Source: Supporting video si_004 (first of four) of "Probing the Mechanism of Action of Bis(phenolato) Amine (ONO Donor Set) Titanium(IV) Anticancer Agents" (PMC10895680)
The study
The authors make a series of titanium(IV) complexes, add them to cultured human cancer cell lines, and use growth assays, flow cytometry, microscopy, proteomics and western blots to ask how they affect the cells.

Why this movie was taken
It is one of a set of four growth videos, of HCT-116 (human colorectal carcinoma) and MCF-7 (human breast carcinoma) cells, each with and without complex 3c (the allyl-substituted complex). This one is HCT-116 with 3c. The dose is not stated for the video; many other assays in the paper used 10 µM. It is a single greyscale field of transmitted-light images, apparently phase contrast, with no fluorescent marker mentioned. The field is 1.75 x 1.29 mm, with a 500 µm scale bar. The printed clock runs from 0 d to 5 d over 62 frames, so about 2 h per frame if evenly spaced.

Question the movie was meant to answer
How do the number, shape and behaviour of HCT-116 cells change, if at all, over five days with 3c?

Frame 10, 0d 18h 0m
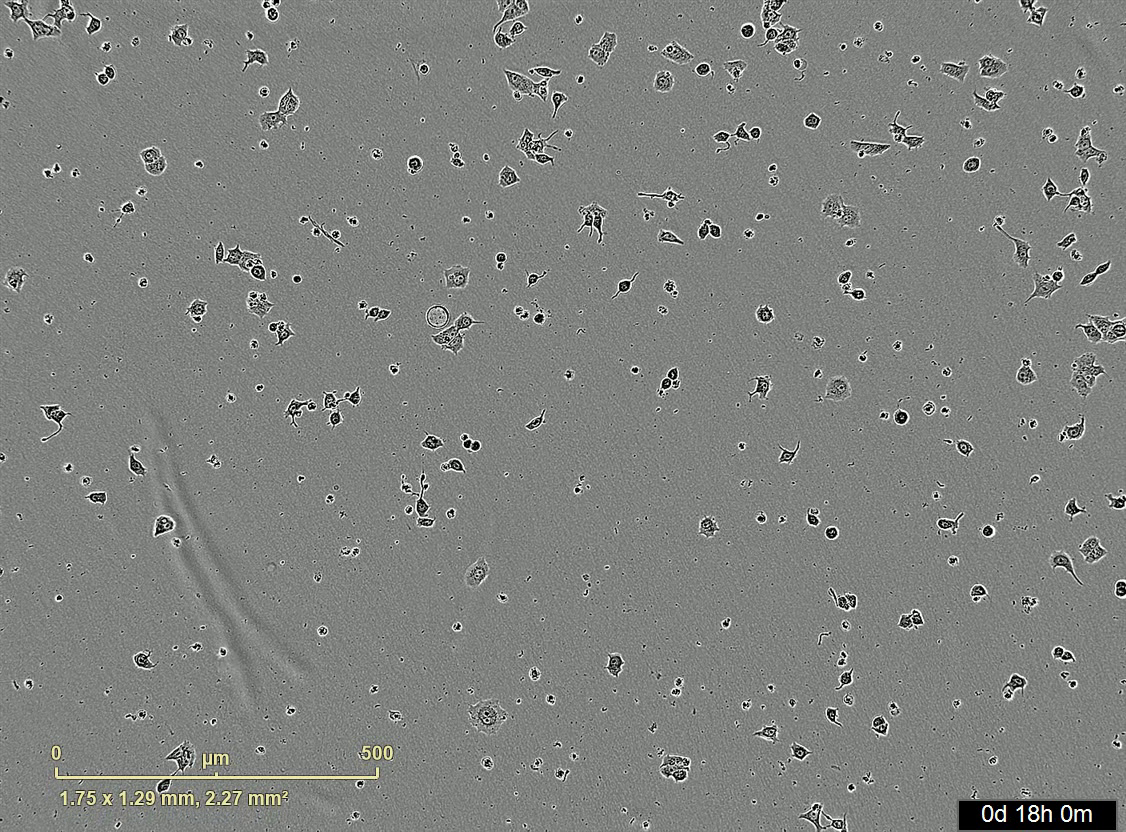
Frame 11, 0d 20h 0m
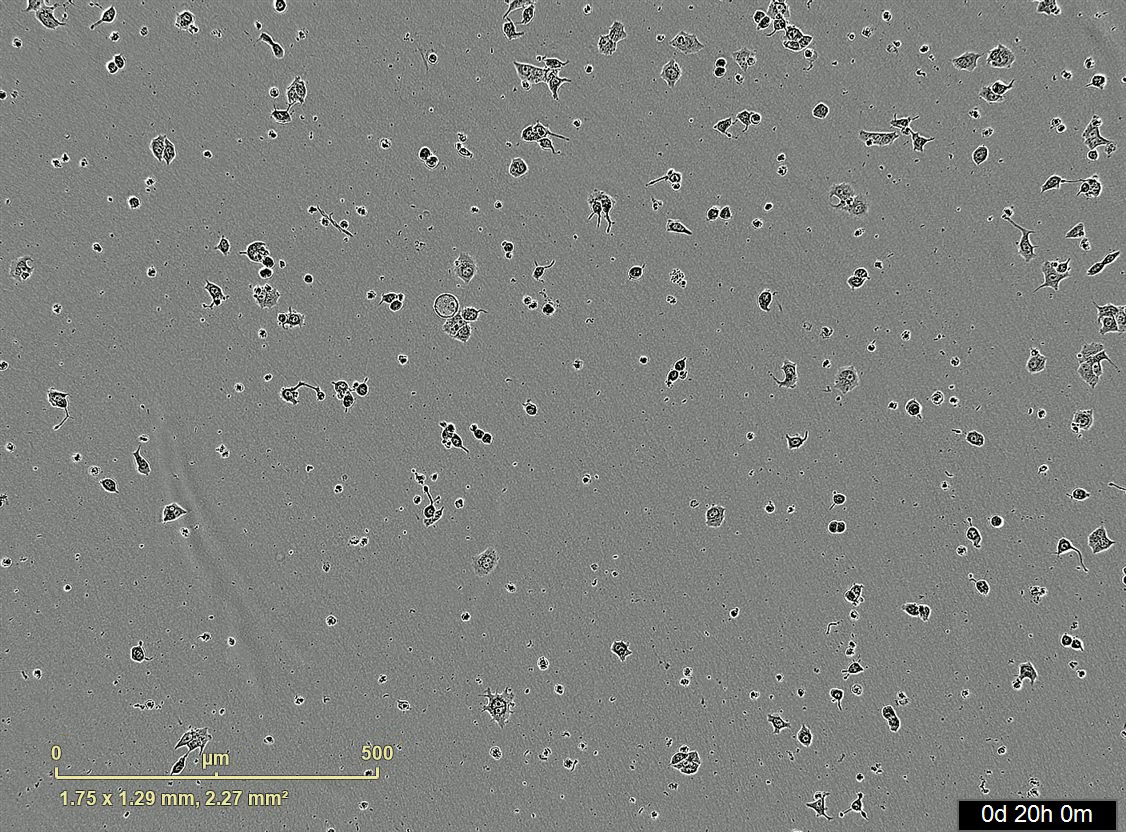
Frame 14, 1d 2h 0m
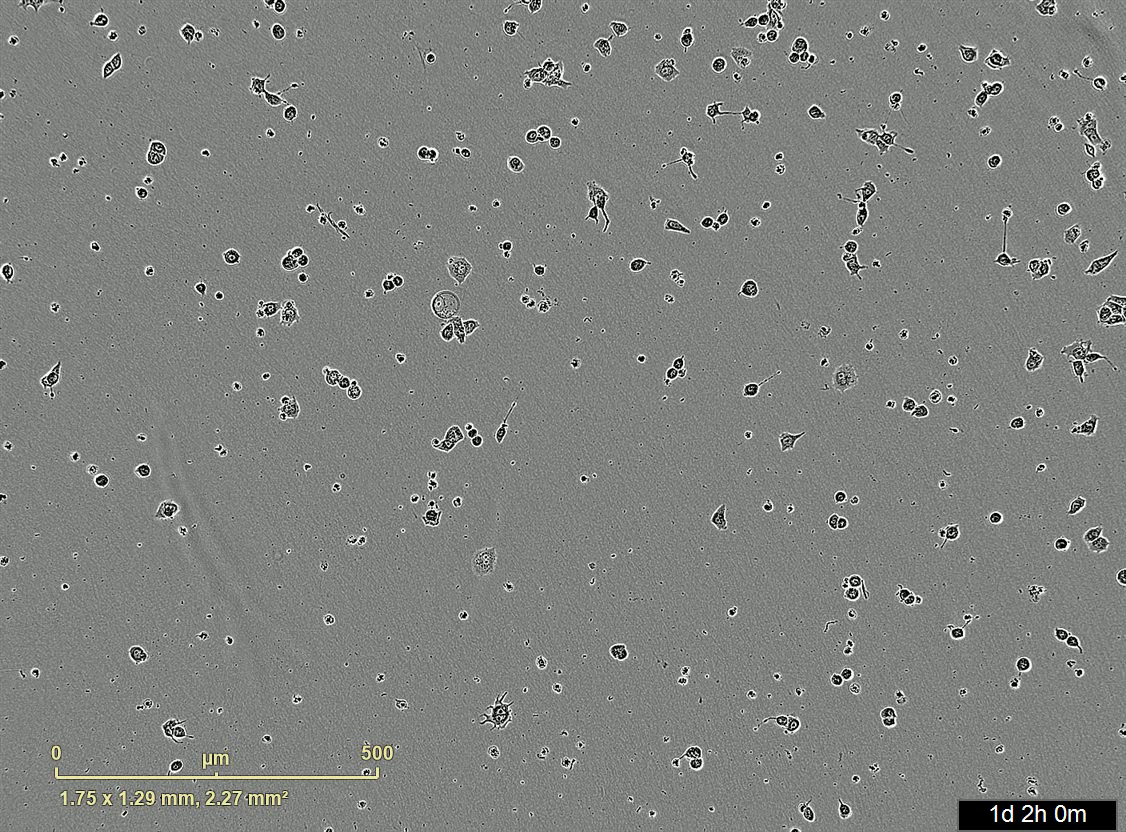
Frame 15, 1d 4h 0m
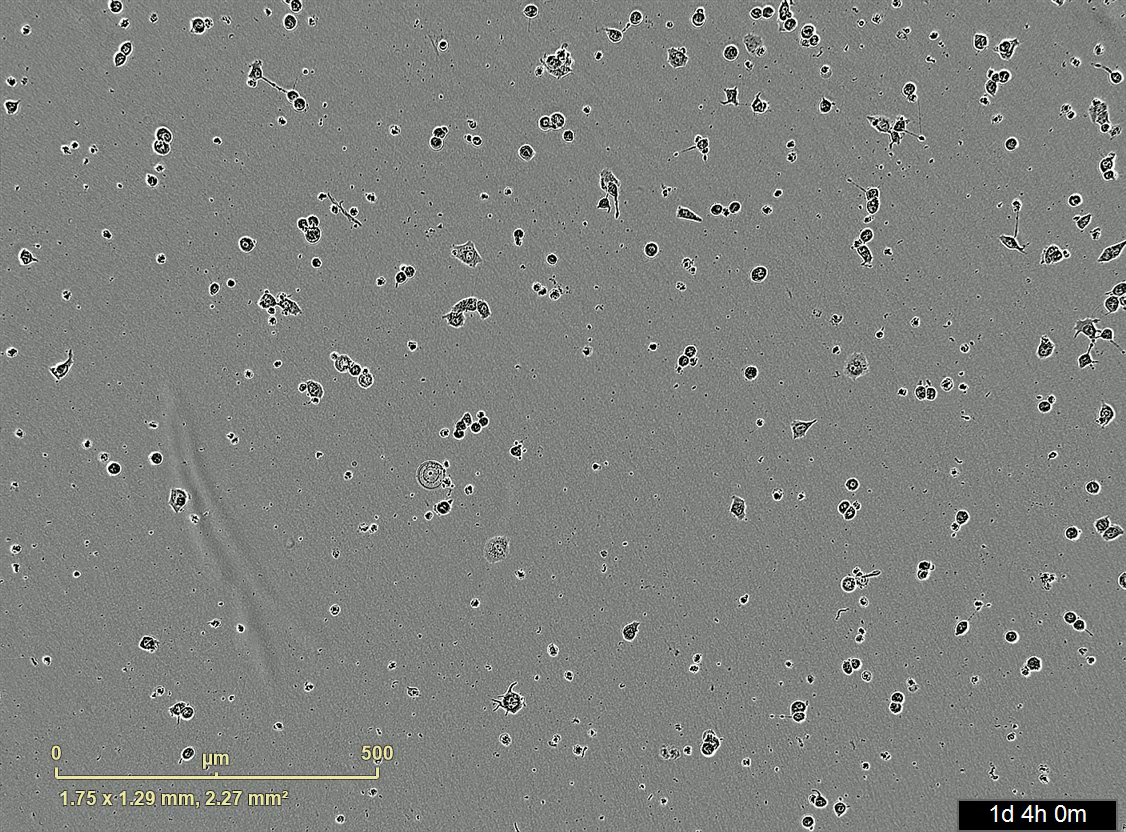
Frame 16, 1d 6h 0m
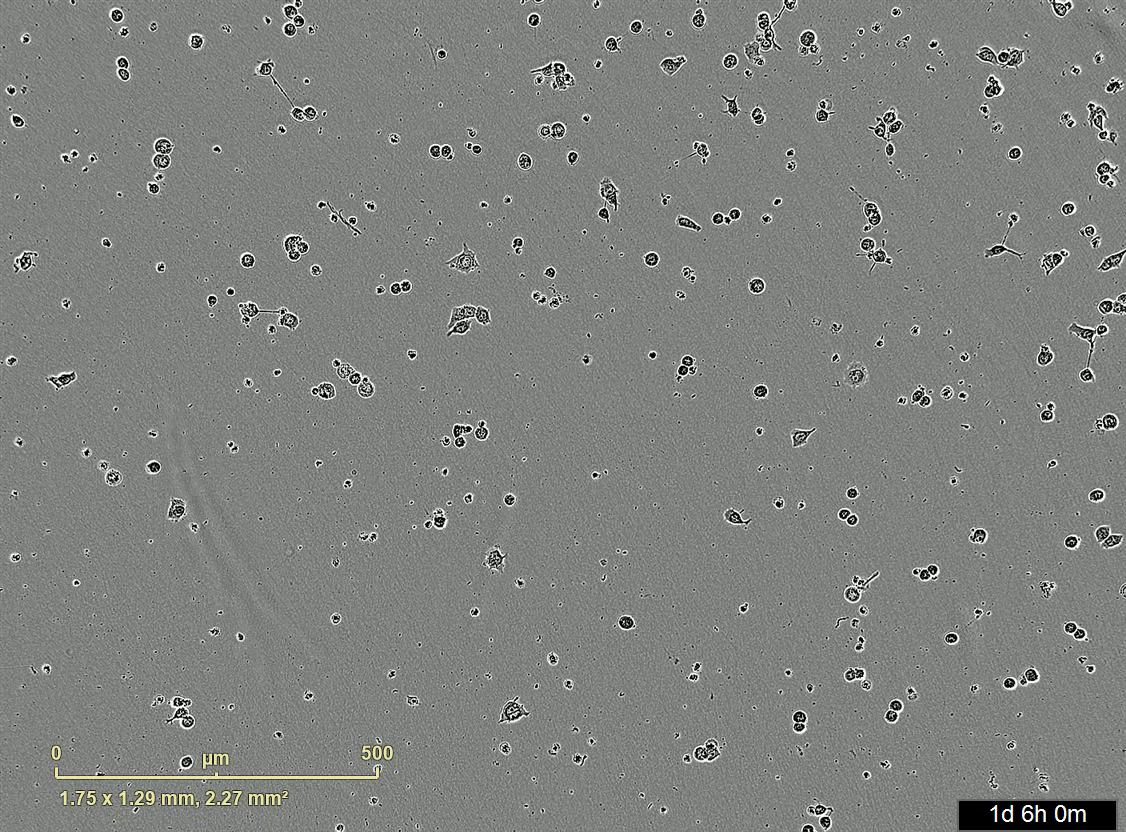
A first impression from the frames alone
Daughter pairs from one rounded cell later become a single round body. Seen: single rounded HCT-116 cells become tight doublets at about 16-20 h. Several of these pairs are one round outline by 24-38 h, and the two cleanest keep about three quarters of the pair's projected area (earlier measurement). Known: two equal spheres merging at constant volume give a silhouette about 0.79 of the two separate ones, while losing one partner would leave about half. Inference: the cleavage furrow regressed or the unsevered daughters re-fused, leaving binucleate cells. If so, 3c would act on cytokinesis as well as on viability, which the background does not mention. Overlap of two rounded cells, or swelling of a lone survivor, could look the same at 2 h per frame.

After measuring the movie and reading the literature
Some treated sister cells rejoin, usually before dying
In one film of colon cancer cells given a titanium compound, six of fourteen traceable pairs of newly divided cells turned back, within two hours, into one body as big as both cells together, usually shortly before dying; whether the compound causes this is untested.

The decisive tests, a membrane label, a nuclear label and untreated cells rounded without drug, cannot be run on these files. What follows is therefore about shape and size only.

Of fourteen isolated pairs traced by hand in one field, eight went from one cell to two and back to one body, five stayed two-lobed, and in one a partner visibly lysed. Six of the eight carried the size expected of both partners: merged volume was 1.02-1.61 times the pair by circle fit, and 0.86-1.62 across other settings. These pairs had existed for 12-18 hours, some partly re-spread, before merging at 30-38 hours.

Three cases speak against a uniform story. H fell to 0.62-0.85 of the pair, as expected if a partner was lost. G could not be measured reliably. Beside D a small dark body appears at the merging frame; without D, five remain. The visibly lysed control gave 0.58, and 8.6% of 70 single-cell steps exceeded 1.64-fold growth, so swelling is real but would have to coincide with an unseen loss in every supported case.

The best reading is coalescence of sisters, probably through an uncut bridge, as cells lose adhesion. The merges coincide with rounding of the field, and all but A of the six soon swell or become granular. Engulfment of one sister by the other would also conserve volume and is not excluded; inner rings occur in ordinary swollen cells too.

That 3c acts on cytokinesis is not shown. None of 61 untreated candidate events clearly re-merged, but several were ambiguous and those cells do not stay round. The two control files are identical, so there is one control of uncertain cell line. Treated MCF-7 gave no clear merge in 40 objects, but no known sisters. Figure S64 implies dosing near 24 hours on the clock, which would put most divisions before drug.

The paper does not report the event. Figure S64 labels such clusters blebbing and shrinkage; Figure S72 shows adherent treated cells without a binucleate count; the 4N peak in Figure S68 cannot separate G2/M from re-fused cells.

The nearest paper opened describes detached fibroblasts that pause before abscission and later regress; it also finds that active Ras restores abscission, which counts against this mechanism in KRAS-mutant HCT-116. Daughter re-coalescence is known with chromatin bridges. What is new is one more example in one field. Five-minute imaging with membrane and histone reporters would settle it.

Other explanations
1. Partner lost and survivor swells. About 15% for the six; likely for H, possible for G and D. For: F shows it, H shrinks to 0.62-0.85 of the pair, a small body appears beside D. Against for A, B, C, E, I: no ghost or departing cell seen; the survivor must gain 1.64-2.84x in the very step its partner vanishes, while 8.6% of 70 single-cell steps exceed 1.64 (some of those are fit jumps).
2. Cell-in-cell engulfment of one sister: about 15%. It conserves volume and fits rounded, detached sisters. Inner rings in B f20-22 are no test, since ordinary swollen single cells show them. No half-engulfed stage was seen, but 2 h sampling could miss it.
3. One cell above the other: about 3%. The outline is larger than either partner in all six and the pair does not reappear.
4. Non-specific fusion of dying neighbours: about 5%. Treated MCF-7 contacts and most clusters here stay separate.
5. Furrow regression within mitosis: excluded by timing for the six (12-18 h as two); possible only for G and H (4 h).

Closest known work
Nearest opened: PMC6702736 (passages). Detached fibroblasts halt before abscission, remain bi-lobed up to 25 h, and some regress to binucleate cells on re-adhesion; active Ras restores abscission. Same: loss of adhesion, long-lived sister pairs, late regression. Differs: fibroblasts, no drug, regression on re-adhesion rather than at pre-death rounding; HCT-116 carry mutant KRAS (established knowledge), which by that paper would favour abscission, so it counts against the bridge reading.
PMC13047055 (passages): daughter re-coalescence with chromatin bridges in mouse ES cells; cause and cell type differ.
PMC4718638 (passages): chromosome bridges can delay abscission or regress the furrow.
Not opened: PMC5505699 (mitotic entosis), PMC6721694 (heat-stressed MCF-7 cell fusion), PMC4944496 (titanium salan Tc52 in G2).
Left as new: only the example, late sister coalescence at rounding in HCT-116 in a titanium-complex movie; none found in searches 30 and 35.

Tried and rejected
Threshold segmentation fragmented the halos; closed masks joined neighbours; circle fits were used instead. A at f17 is still slightly bilobed, so 1.61 is unreliable; f18 gives 1.10. H and G are kept as sequences but dropped as volume evidence. Speck counts did not date drug addition in the main movie. (614,657), lobed at f14 then one body at f15, left the window and was not counted. My earlier count of six events was incomplete: a second census found H and I.

